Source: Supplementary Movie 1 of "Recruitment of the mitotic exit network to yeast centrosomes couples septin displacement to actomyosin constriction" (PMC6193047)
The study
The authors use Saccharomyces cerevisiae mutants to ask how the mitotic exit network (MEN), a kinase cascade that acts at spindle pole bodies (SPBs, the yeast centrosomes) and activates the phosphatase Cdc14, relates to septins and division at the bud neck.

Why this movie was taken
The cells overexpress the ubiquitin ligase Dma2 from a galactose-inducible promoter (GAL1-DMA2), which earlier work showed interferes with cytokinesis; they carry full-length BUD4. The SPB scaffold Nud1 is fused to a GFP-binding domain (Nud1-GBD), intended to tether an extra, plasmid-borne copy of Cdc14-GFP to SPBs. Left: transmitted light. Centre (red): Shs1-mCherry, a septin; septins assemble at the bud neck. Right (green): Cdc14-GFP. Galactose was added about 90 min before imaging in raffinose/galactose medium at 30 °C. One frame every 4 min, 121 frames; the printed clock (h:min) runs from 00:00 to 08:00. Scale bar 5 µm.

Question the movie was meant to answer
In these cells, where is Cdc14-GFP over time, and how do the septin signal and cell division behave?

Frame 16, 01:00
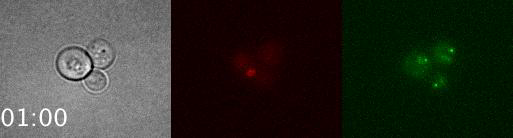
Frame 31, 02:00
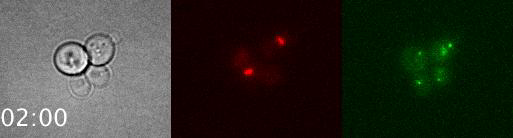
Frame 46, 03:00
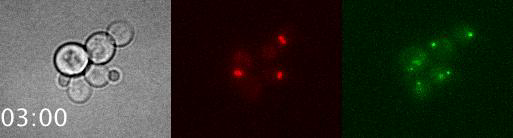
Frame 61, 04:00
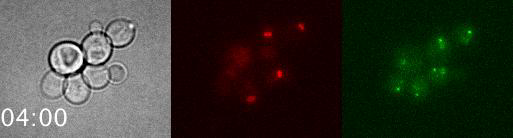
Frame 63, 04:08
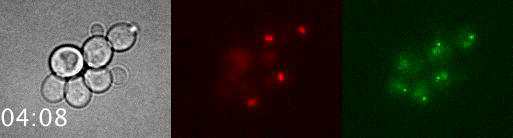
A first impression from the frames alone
Septin collars vanish outright, with no lasting split rings despite full-length Bud4. Seen: collars stay bright well into anaphase, then fall to the diffuse level within one to three frames (00:36-00:44, 03:00-03:08, 05:00-05:08, 06:28-06:32, 07:04-07:12). No paired rings are seen afterwards and new Shs1 appears only later. Established: split septin rings normally persist into the next cycle, and this needs Bud4. Inference: constitutive Cdc14 at SPBs, excess Dma2 or both may turn splitting into complete disassembly, for example through Bud4 or septin dephosphorylation or ubiquitylation. 'Rescue' could then mean clearance of the old collar rather than normal splitting.

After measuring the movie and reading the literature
Septin collars fade without visible split rings
In 10 of 10 collar losses followed in these engineered yeast cells, the septin collar drops to faint levels within about 4 to 8 minutes with no visible pair of rings, as the authors report, though this movie could miss very dim rings.

In normal budding yeast the septin collar splits into two rings at cytokinesis, and Bud4 helps to stabilise them. The first reader saw collars vanish instead.

What cannot be tested comes first. No control movie is supplied, and the movie shows neither Bud4 nor Myo1. Moreover, the paper's own wild-type cells lose about 80% of their neck signal within about 2.5 minutes when they split (Fig. 1b). A steep drop is therefore normal. The unusual part would be the absence of dim rings afterwards.

I followed ten collars that were lost. In 10 of 10 the peak fell to 10-24% of plateau one frame after the last detection and to 9-17% a frame later. In 10 of 10 no pair of rings is visible. Neighbouring collars stay bright, so focus and bleaching are not the cause. I then added synthetic ring pairs to collar-free parts of the same frames. Pairs at 15% of collar brightness per ring would have exceeded all ten necks. Pairs at 10% would have exceeded most: 7 of 10 necks lie below their 5th percentile. Pairs at 5% could be present. Against complete loss, all ten necks are above the blank median and three are above its 95th percentile. Cdc14-GFP dots lie on both sides of the neck in 7 of 10 losses, and three are unresolved.

So lasting rings are absent or very faint; 'vanish outright' is slightly too strong for this movie. Cause is untested. The paper gives context: excess Dma2 alone mostly leaves stable collars, deleting BUD4 in such cells gives sudden septin disappearance in 88%, and activated Tem1 allows clearance without changing septin ubiquitylation. A weakened ring stabiliser is a fair inference.

None of this is new. The authors cite this movie for septin disappearance in 97% of cells (n = 337) and say in the Discussion that septins disappear rather than split, perhaps through stabilisers like Bud4. Fig. 7b shows it, referees raised it, and the later commentary says displacement can be by splitting or clearance. Only my count and detection limit add anything.

A decisive test would image septins and Bud4 at short intervals in tether-only cells, which exist in the strain list but appear only as FACS profiles, beside wild type under the same settings.

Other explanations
1. Ordinary splitting with rings too dim to resolve. For: wild type drops about 80% in about 2.5 min; residue at about the 5%-per-ring level cannot be excluded; 4-min interval. Against: a wild-type-like pair, if about 10% each, should have exceeded 7 of 10 necks, and the authors and referees judged it disappearance. The 10% figure is inference, since ROI and background differ. About 20-25%.
2. Direct septin ubiquitylation by excess Dma2. For: Cdc11 and Shs1 are hyper-ubiquitylated. Against: GAL1-DMA2 alone mostly keeps stable collars, and TEM1-Q79L allows clearance without changing that ubiquitylation. About 10% as main cause.
3. Loss of Shs1-mCherry only. Only Shs1 was imaged here; Cdc10-GFP clears in GAL1-DMA2 shs1-delta, a different strain. About 5%.
4. Focus, bleaching or splicing: neighbouring collars stay bright. Under 2%.
5. Truncated bud4: the listed strain carries bud4::LEU2::BUD4; not checkable from pixels. About 3%.

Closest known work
Nearest: PMC6193047 (source, opened): same movie, observation and Bud4 suggestion. Left as new: only the count, the residual values and the detection limit.
PMC6545438 (opened): same authors; displacement by splitting or by complete clearance; no Bud4 test in this strain.
PMC11035697 (opened): truncated bud4 gives disassembly instead of splitting; HOF1 phosphomimics restore splitting/clearance in GAL1-DMA2; different trigger.
PMC8656427 (opened): Bud3 and Bud4 stabilise the double ring; no tether.
PMC5413497 (opening only): normal collar-to-two-rings transition.

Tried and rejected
Dim pairs sought at high gain: none seen. Bleaching, focus, saturation and repeated frames rejected. My first report called 15-20% rings the limit and misquoted three ranges; a check gives a better limit and the ranges are corrected here. I had also not compared with wild-type Fig. 1b, which weakens the claim and lowers the observation from confirmed to partly confirmed. Control movies: none. A check was empty; a check matched no text.

